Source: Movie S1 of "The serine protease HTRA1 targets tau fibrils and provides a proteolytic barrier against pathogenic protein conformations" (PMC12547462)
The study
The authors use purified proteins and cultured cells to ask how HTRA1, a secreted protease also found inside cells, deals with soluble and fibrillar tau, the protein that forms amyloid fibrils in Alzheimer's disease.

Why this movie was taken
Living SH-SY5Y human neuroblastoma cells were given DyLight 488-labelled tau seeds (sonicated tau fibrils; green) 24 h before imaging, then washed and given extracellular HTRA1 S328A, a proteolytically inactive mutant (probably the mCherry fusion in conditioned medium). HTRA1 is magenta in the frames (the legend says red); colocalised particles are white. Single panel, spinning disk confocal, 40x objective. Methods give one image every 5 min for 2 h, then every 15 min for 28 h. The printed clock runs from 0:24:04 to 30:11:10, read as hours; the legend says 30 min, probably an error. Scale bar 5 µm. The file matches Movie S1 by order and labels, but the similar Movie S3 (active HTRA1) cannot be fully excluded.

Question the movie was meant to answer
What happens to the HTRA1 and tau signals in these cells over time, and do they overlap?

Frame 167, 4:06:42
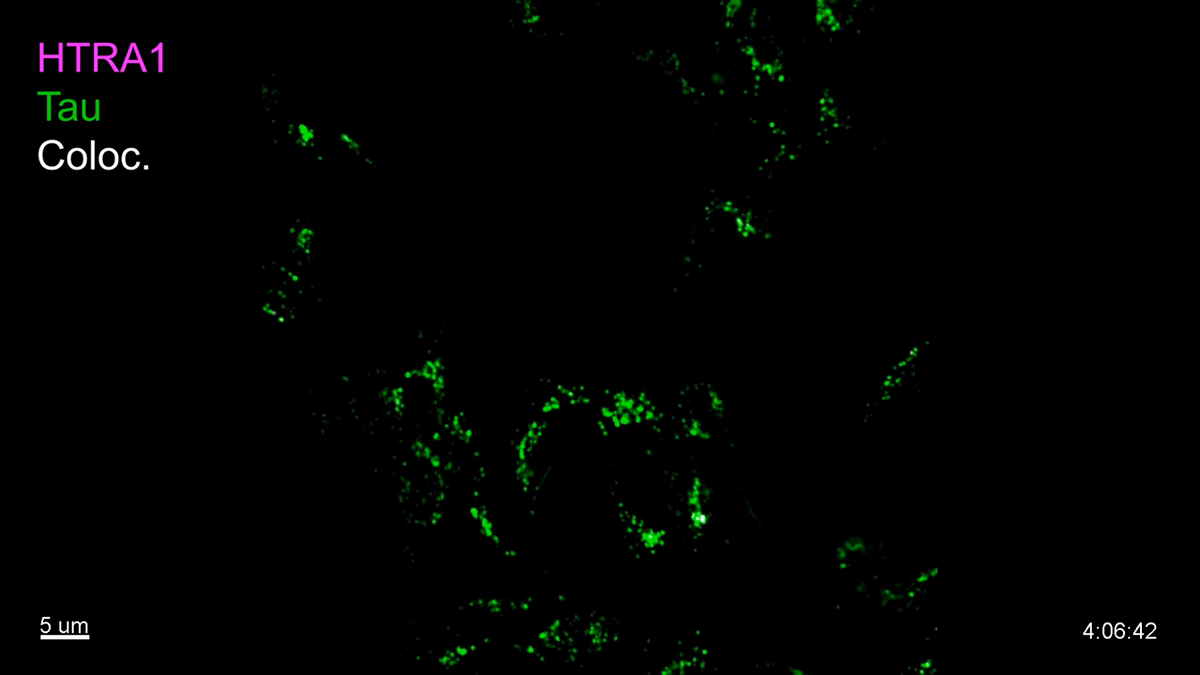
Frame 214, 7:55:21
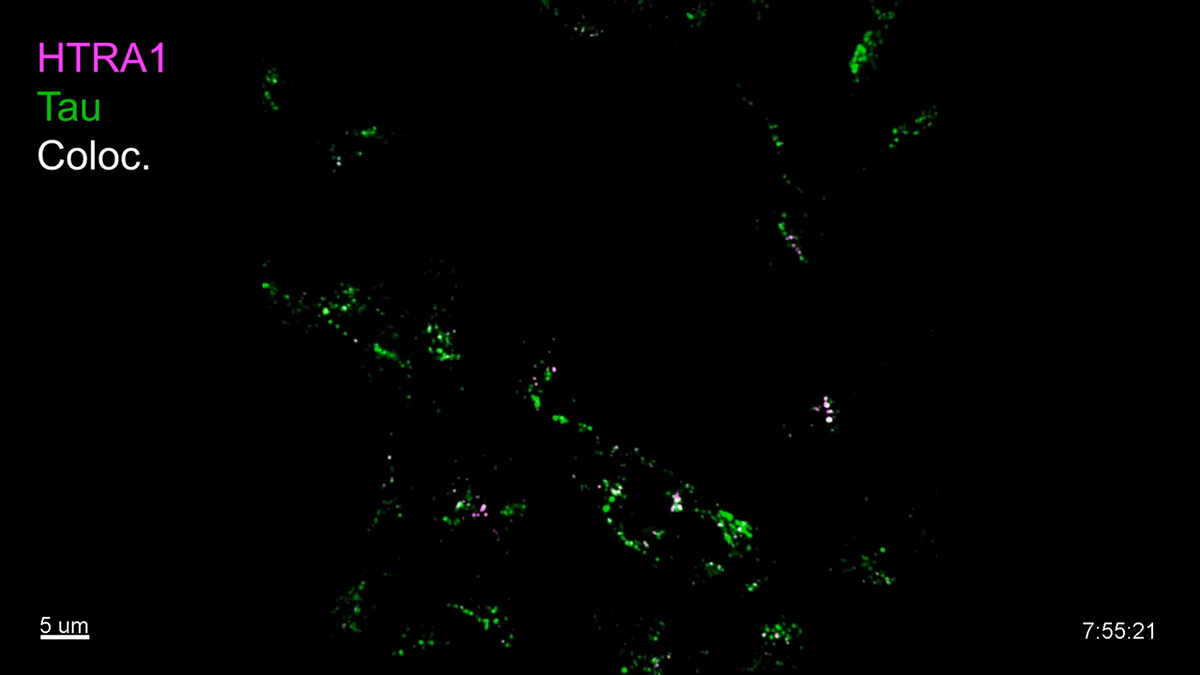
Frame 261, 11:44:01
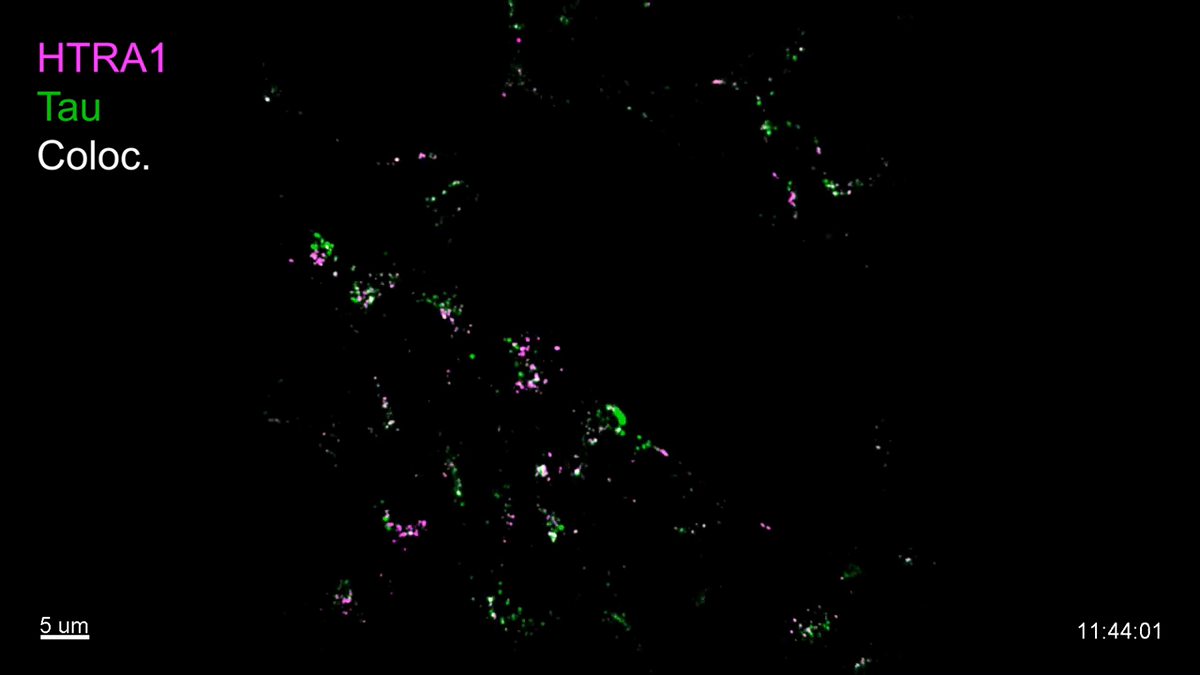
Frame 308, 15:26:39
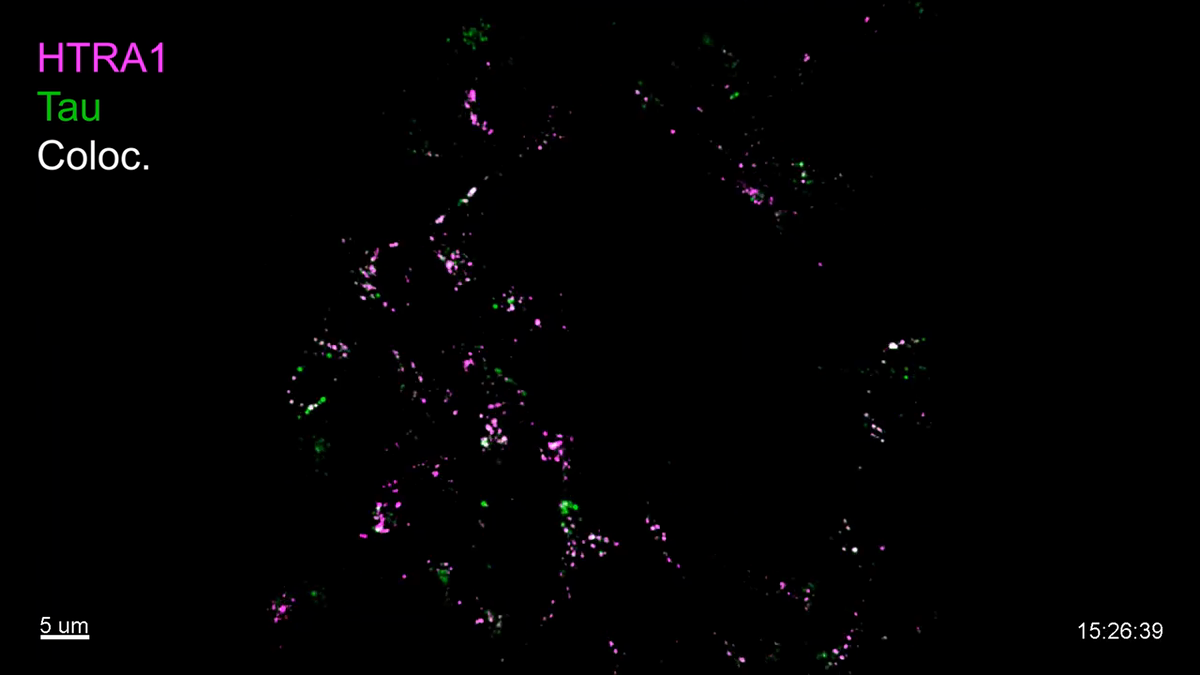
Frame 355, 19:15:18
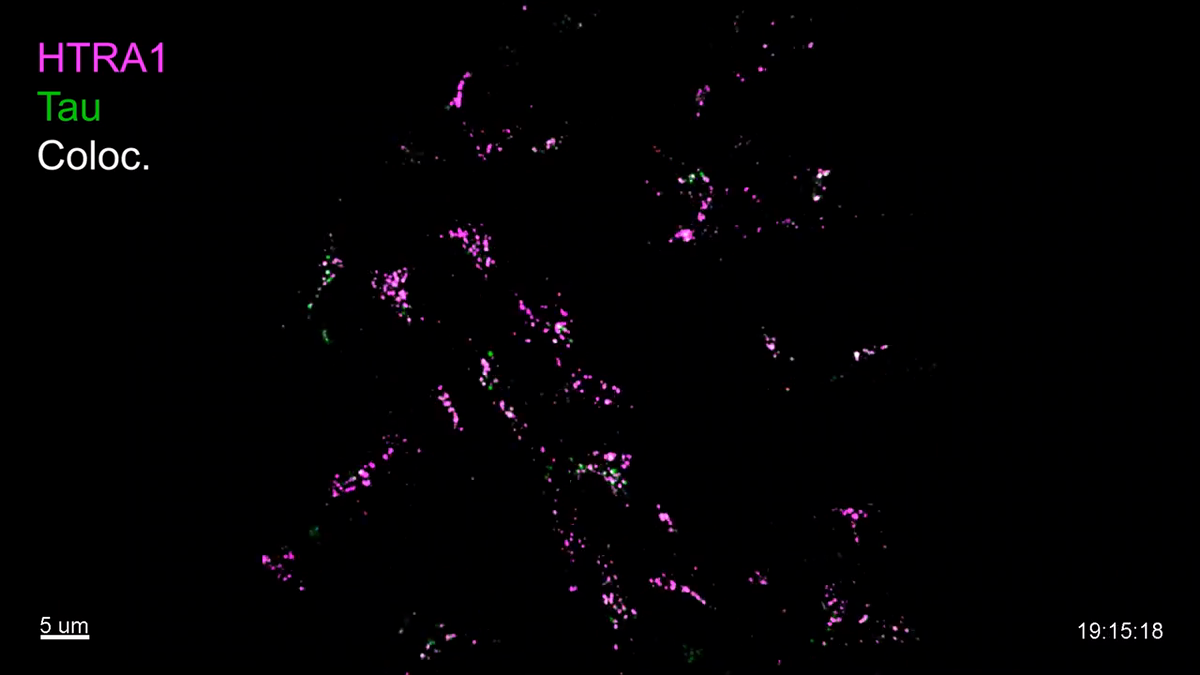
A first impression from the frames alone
Tau falls below a tenth of its start although the added HTRA1 is nominally dead, more than in the study's active-protease movie. Frames show total tau, overlap included, steady to about 4 h and then falling to about two-thirds by 7:55, a third by 15:26 and under a tenth by 30:11. My comparison with the companion movies gave a fall to only about a quarter with active HTRA1 (S3) and similar punctate tau in PBS (S4), so the order is the reverse of what catalysis predicts. Inference: heavier light dose here (about 300 images at 6 min intervals) is the simplest cause. A file or label swap between S1 and S3 is a real alternative, because the background cannot exclude it. The most interesting option is that catalytically dead HTRA1 loosens fibrils so that lysosomal proteases can finish them; non-proteolytic remodelling is reported for alpha-synuclein (PMC10948756).

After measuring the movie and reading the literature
Tau glow fades, but not through dead HTRA1
In the one movie that tests it, the green tau glow fades to roughly a fifth over 30 hours with an enzyme-dead HTRA1 added, but the spots mostly get dimmer rather than disappear, and the paper's matched experiment shows the dead enzyme removing far less tau than the live one, so the surprising order comes from comparing movies made and displayed differently.

The tests that would settle the cause cannot be run here: no inactive-HTRA1 and control movies at equal light, no unimaged wells, no raw intensities. What follows is one field of one movie.

Neuroblastoma cells that had swallowed green tau seeds were given an HTRA1 that cannot cut protein. The first reader saw more tau loss than with active HTRA1 and suggested heavy illumination, swapped files, or fibril loosening by dead HTRA1.

The loss is seen; its depth is uncertain. Magenta display colour contains some green, which I measured in Movie S2 before tau arrived. Corrected tau falls to 0.70 at 8 h, 0.43 at 15 h and about 0.22 at 30 h. None of the last 30 frames is below a tenth with three leakage corrections; 22 of 30 are with the strongest. With a brightness-matched leakage limit, 365 of 400 spots at 30 h still carry excess green, against 7 of 209 in the HTRA1-only control, while median excess falls 81 to 16. So most sites dim rather than vanish. Caution: 91% exceeds the paper's own overlap, so some late green may not be tau. The display is clipped below and saturated above.

The cross-movie ranking is not a valid comparison. S1 holds 299 distinct images, S3 and S4 136; microscope, camera, tag and protein source also differ. S3 tau falls to 0.30 and PBS tau to 0.73. A file swap is effectively excluded by title cards and channels.

The paper holds the matched test. Fig. 4G ends near 0.0145 with PBS, 0.011 inactive and 0.004 active, the order catalysis predicts. In the S1 condition spots fall about 16 to 9, against 14.5 to 10 in medium alone; the authors mention bleaching and favour condensation. One field can mislead: S2's tau falls late while its population plot keeps rising.

I infer, without proof, bleaching plus ordinary intracellular loss. Against this, the loss accelerates as HTRA1 arrives and does not fit one bleaching exponential, and PBS puncta barely change in S4. Quenching by mCherry or HTRA1-dependent loss would fit that timing; too few HTRA1-free spots remained to test it.

One thread stays open: inactive HTRA1 ends about a quarter below PBS in Fig. 4G, and it reduces seeded tau aggregation in vitro, as inactive HTRA1 does for alpha-synuclein (PMC10948756). But bands lie close and the reverse-order experiment shows no gap. This movie adds no clear evidence for it.

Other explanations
1. File swap S1/S3: about 0.02. S1's card reads 'cytosolic tau fibrils, uptake of extracellular HTRA1', with HTRA1 shown; S3's reads 'HTRA1 (not shown)', with CellTracker, another layout and clock. A mix-up of protein at the bench is untestable.
2. Inactive HTRA1 remodels fibrils for lysosomes, as main cause: about 0.08. For: loss follows HTRA1 arrival; S328A lowers pelleted tau in vitro (Fig. 3); Fig. 4G S328A ends about a quarter below PBS. Against: spot decline in DMEM is close; spots persist; no S328A effect in the reverse order (Fig. S4J).
3. HTRA1-independent lysosomal loss of tau or dye: about 0.3 as a contributor; PBS tau falls to 0.73. Not separable from bleaching.
4. FRET quenching of DyLight 488 by mCherry: about 0.1 as a contributor; timing fits. Untested: by 15 h only 1 HTRA1-negative spot remained.
5. Cells entering or leaving one field, or focus: minor. S2's field falls late (5.5 to 2.0) while Fig. 4C rises.

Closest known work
PMC12547462 (opened; source, nearest): same condition and tau decline; its matched plot gives active > inactive > PBS loss, not the cross-movie order. Left as new: only the depth of dimming in this single field, which is not interpretable.
PMC10948756 (opened in passages): proteolytically inactive HTRA1 prevents and reverses alpha-synuclein fibrillisation and, when expressed, prevents seeding in cells. Same: catalysis-independent remodelling. Differs: alpha-synuclein, and no live tracking of internalised tau in the passages read.
PMC10479434 (not opened; abstract): related preprint.
PMC12758206 (not opened; abstract): alpha-synuclein fibrils truncated in neurons, quickly degraded in glia, a lead for HTRA1-independent loss.

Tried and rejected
File swap: rejected by title cards and channels. Blended frames: no sign. True plateau to 4 h: undermined by saturation. Bleaching test by HTRA1-negative against positive spots: failed, too few negatives. Fixed-threshold late spot count (496): its false-positive control was unmatched (44-85), so replaced by the brightness-matched test. Pixel measurement of figure panels: files unavailable. Two searches found no study of bleaching of internalised DyLight 488 tau.

